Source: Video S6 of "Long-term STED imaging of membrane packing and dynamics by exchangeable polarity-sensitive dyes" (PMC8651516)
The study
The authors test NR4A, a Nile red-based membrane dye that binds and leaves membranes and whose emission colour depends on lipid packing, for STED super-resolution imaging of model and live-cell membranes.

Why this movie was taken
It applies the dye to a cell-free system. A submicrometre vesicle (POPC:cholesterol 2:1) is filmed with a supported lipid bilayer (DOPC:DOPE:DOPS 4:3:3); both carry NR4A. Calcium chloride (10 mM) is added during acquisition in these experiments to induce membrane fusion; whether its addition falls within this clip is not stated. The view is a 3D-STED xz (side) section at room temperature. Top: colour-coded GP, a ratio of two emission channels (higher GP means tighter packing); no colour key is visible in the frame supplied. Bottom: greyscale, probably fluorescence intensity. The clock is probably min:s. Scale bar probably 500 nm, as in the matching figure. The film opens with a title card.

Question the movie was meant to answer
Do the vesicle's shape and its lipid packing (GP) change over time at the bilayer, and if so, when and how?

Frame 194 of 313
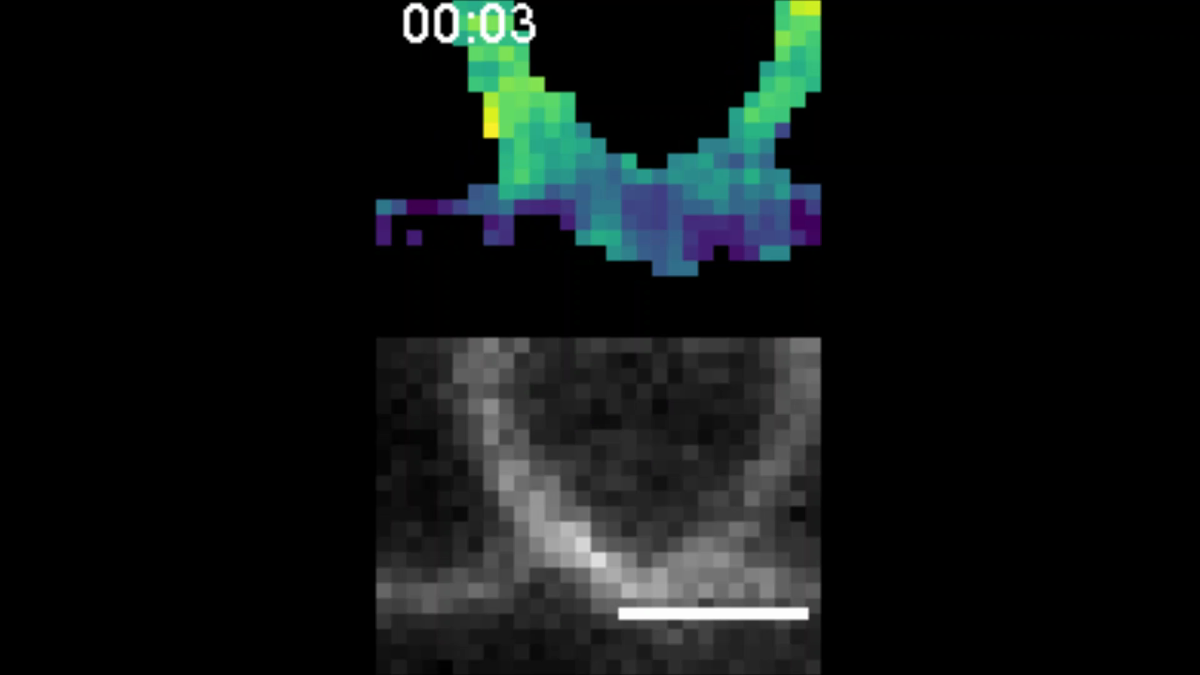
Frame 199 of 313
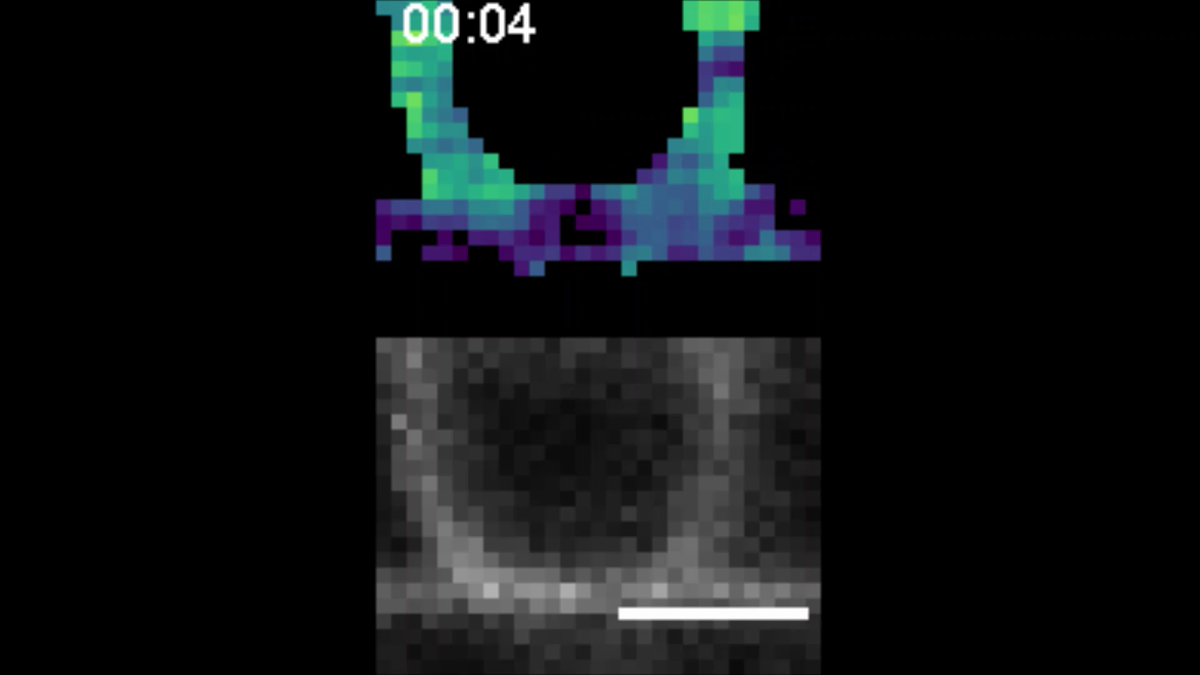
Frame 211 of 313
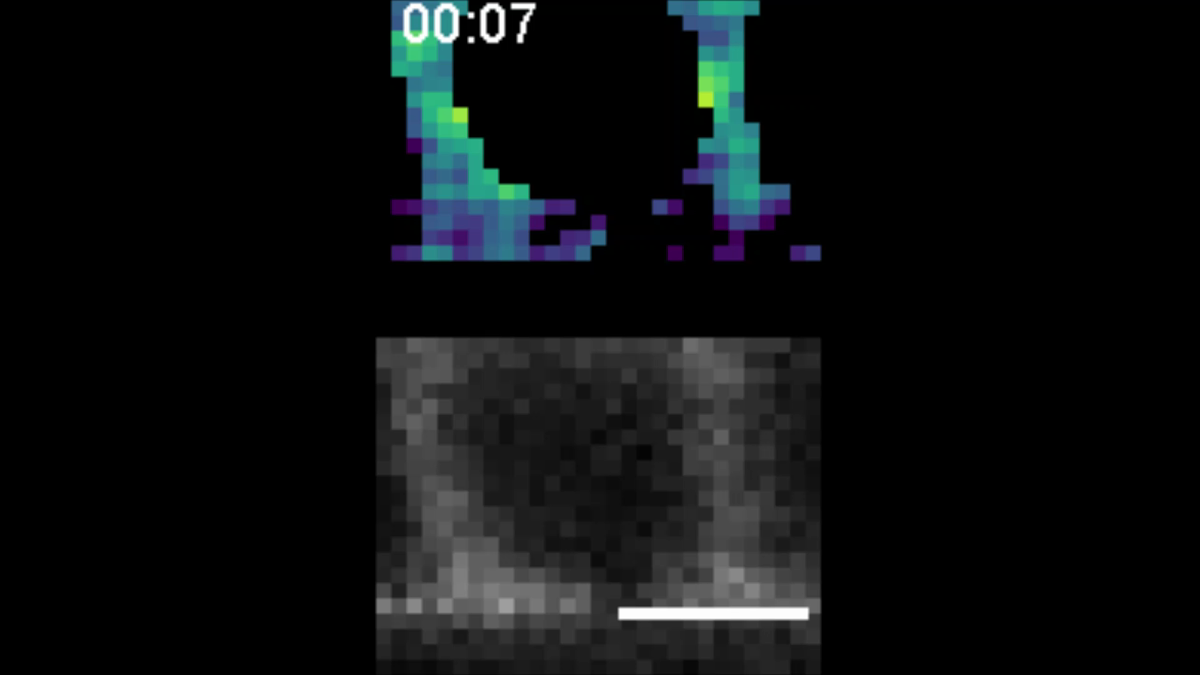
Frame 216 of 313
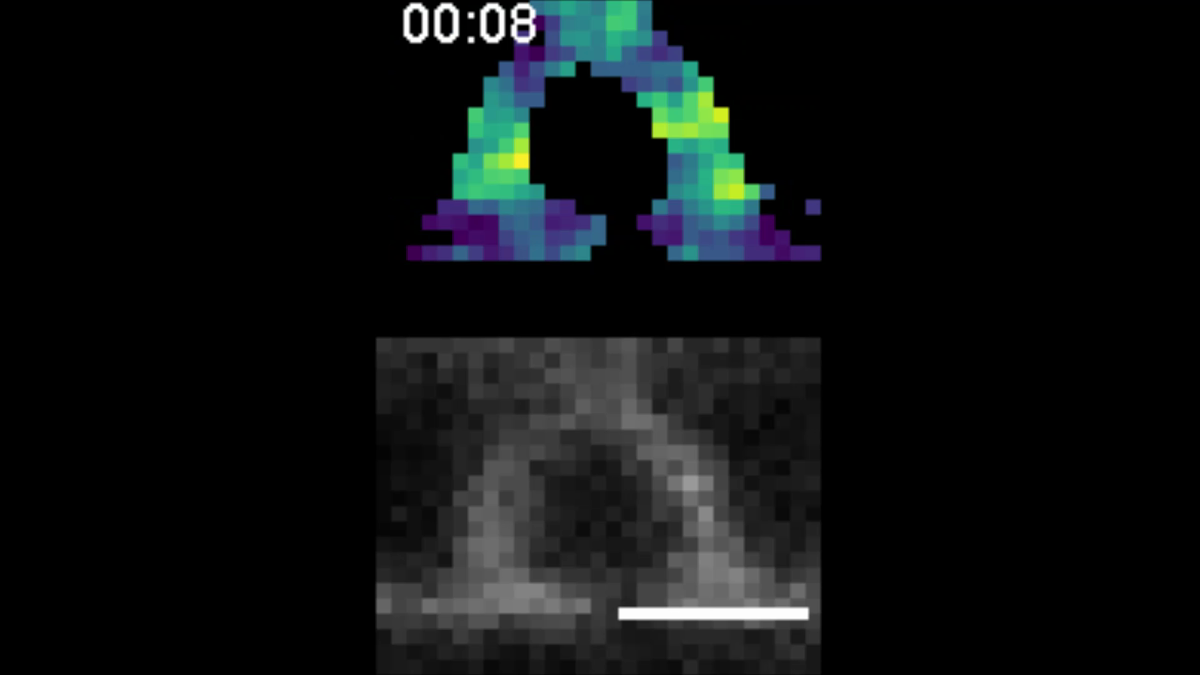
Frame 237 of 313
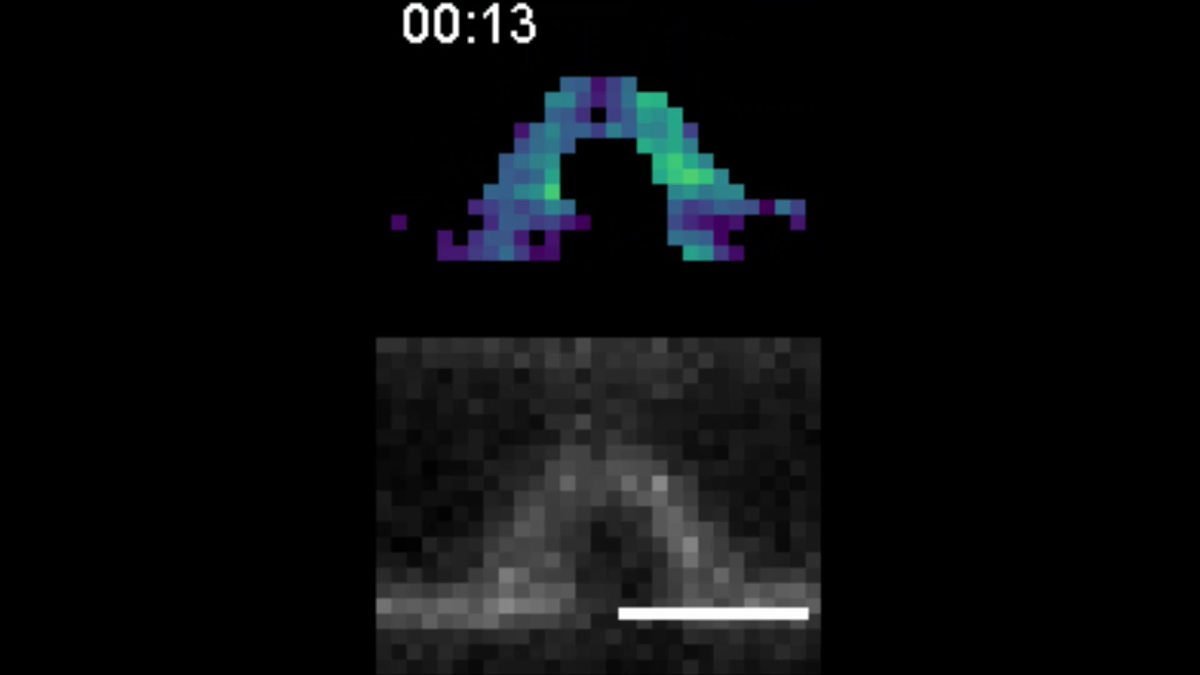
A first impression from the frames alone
The dome may be tethered to membrane above it: a band joins its apex from 8 to 11 s, then is gone when the dome drops at 13 s. Seen: at 7 s the walls leave the view upright and wide apart. At 8 s they meet at an apex, and membrane signal continues above it in both the GP map and the intensity panel. That band is still at the top of the GP map at 9 and 11 s. At 13 s it has gone from the map and the dome is clearly lower. Inference: the vesicle may have constricted into a lower dome joined by a neck to an upper remnant. Loss of the neck at 12 to 13 s would release the upward pull and let the dome relax, explaining both the two-step collapse and the missing membrane. The event would then be partial fusion with fission, not simple absorption into the bilayer. Sideways movement out of the section, or a neighbouring vesicle above, remains possible.

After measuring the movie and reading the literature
Band above the fused vesicle is mostly glare
In this one fusion event, the 'tether' that seems to hold up a collapsing artificial vesicle is mostly blur from its own peak plus a ghost glow of the flat membrane, cut off by a display threshold; only one image, at 8 seconds, has extra signal that remains unexplained.

This concerns one event. A cholesterol-containing vesicle sits on a supported bilayer; at 7 s its walls leave the field upright, at 8 s they meet in an apex, and at 13 s the dome is lower. The first reader saw membrane above the apex from 8 to 11 s and proposed a neck whose loss released the dome. Whether membrane lay above the field, and whether contents were kept, cannot be tested: there is one plane, 880 nm tall, and no lumen dye.

The shape change is real. The apex drops about 160 nm between 12 and 13 s while the bilayer stays put.

The band is largely a display effect. The colour map keeps pixels whose local mean exceeds about 54 grey levels, a rule matching 97% of its mask, and it starts about two rows below the top of the intensity panel. Methods confirm thresholding. At 9-12 s the apex is 2-3 pixels from that edge; when it falls, the weakened glow drops below threshold.

The deciding test compares signal at equal distances above the apex. From 14 to 30 s it averages 69, SD 15. At 9-13 s it is 79, 76, 76, 90 and 97: 0 of 5 frames exceed 2 SD, and 13 s, after the supposed release, is highest. The test has power: a simulated tether of 20 grey levels, about a fifth of apex brightness, is found in about 100% of 4-frame averages, one of 10 levels in 46%. Against my reading, all 4 frames at 9-12 s lie above the later mean, and a few of 18 analysis variants reach nominal significance (p 0.02 at lowest, uncorrected), so a weak extra signal is possible.

A ghost adds to the glow. In Video S7 a faint ceiling hangs over bare bilayer, follows its drift and enters the GP map as if membrane. Fig. 4B shows a dark gap and then glow on both sides of the bilayer. With the two-lobed depletion beam I infer an undepleted axial lobe; my optical model reproduced it only weakly.

One frame survives. At 8 s the signal is 130 (z 4.1) and outranks all 17 later frames in 16 of 18 variants. Motion during the scan, a neighbour or a brief remnant could do this. It is gone by 9 s, so it cannot have held the dome until 13 s.

In confocal Video S5 the base opens and a dome remains, in line with the authors' full fusion. Fig. 5C prints both dome heights; 5D plots only GP. Shrinking omega profiles are known in secretory cells (PMC10761761). A taller volumetric recording would settle the 8 s frame.

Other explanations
For the 8 s excess only (1 frame of 1 event): motion of the dome during the scan, about 55%, fits its single-frame duration, but scan order and full-frame time are not given, so untested. Brief remnant or neck, about 20%: the excess is real in 16 of 18 variants, but the bright signal is 320-360 nm wide in the mask and widens upward, and it is gone by 9 s. Neighbouring vesicle or out-of-plane movement, about 15%: single-plane, 880 nm field, untested. Chance or another cause, about 10%.
Tether lasting to 11-12 s and released at 13 s (first reader): about 5%. Against: no frame at 9-12 s is distinguishable, and 13 s (97), when the tether should be gone, is higher than all of 9-12 s (79, 76, 76, 90). A tether below about 10 grey levels is not excluded.
Drift or bleaching: SLB row and brightness are steady through the step; rejected.

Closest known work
PMC8651516 (source, opened in passages): the same event, called fusion; does not discuss the band or height step. What is left: the caution that the apparent band is mainly threshold and blur, and one unexplained frame.
PMC10761761 (opened in passages), nearest on biology: STED xz images of fusion-made omega profiles that shrink, some ending as a lambda shape; live chromaffin cells with protein machinery rather than protein-free bilayers.
PMC5962904 (opened in passages), nearest on optics: theory of the pi-step 3D-STED depletion focus and its aberrations; not about ghost planes.
PMC5013665 and PMC9097520 (search abstracts only, not opened): omega-profile merging driven by actin tension in cells; giant vesicles forming patches on supports.

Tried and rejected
Diffraction forward model with a closed dome under-predicted ghost and skirt before and after 13 s; not used as a null. Early mask registration without a vertical offset failed, one script crashed; fixed in a check. Ratios in a check (0.62 at 8 s, 0.41-0.53 at 9-12 s, 0.19-0.37 later) suggested a real band but used unequal distances from the apex, because the rows were cut off at the top; matched distances removed most of that difference. My first draft listed the 9-12 s top-row values in the wrong order; corrected from a check.

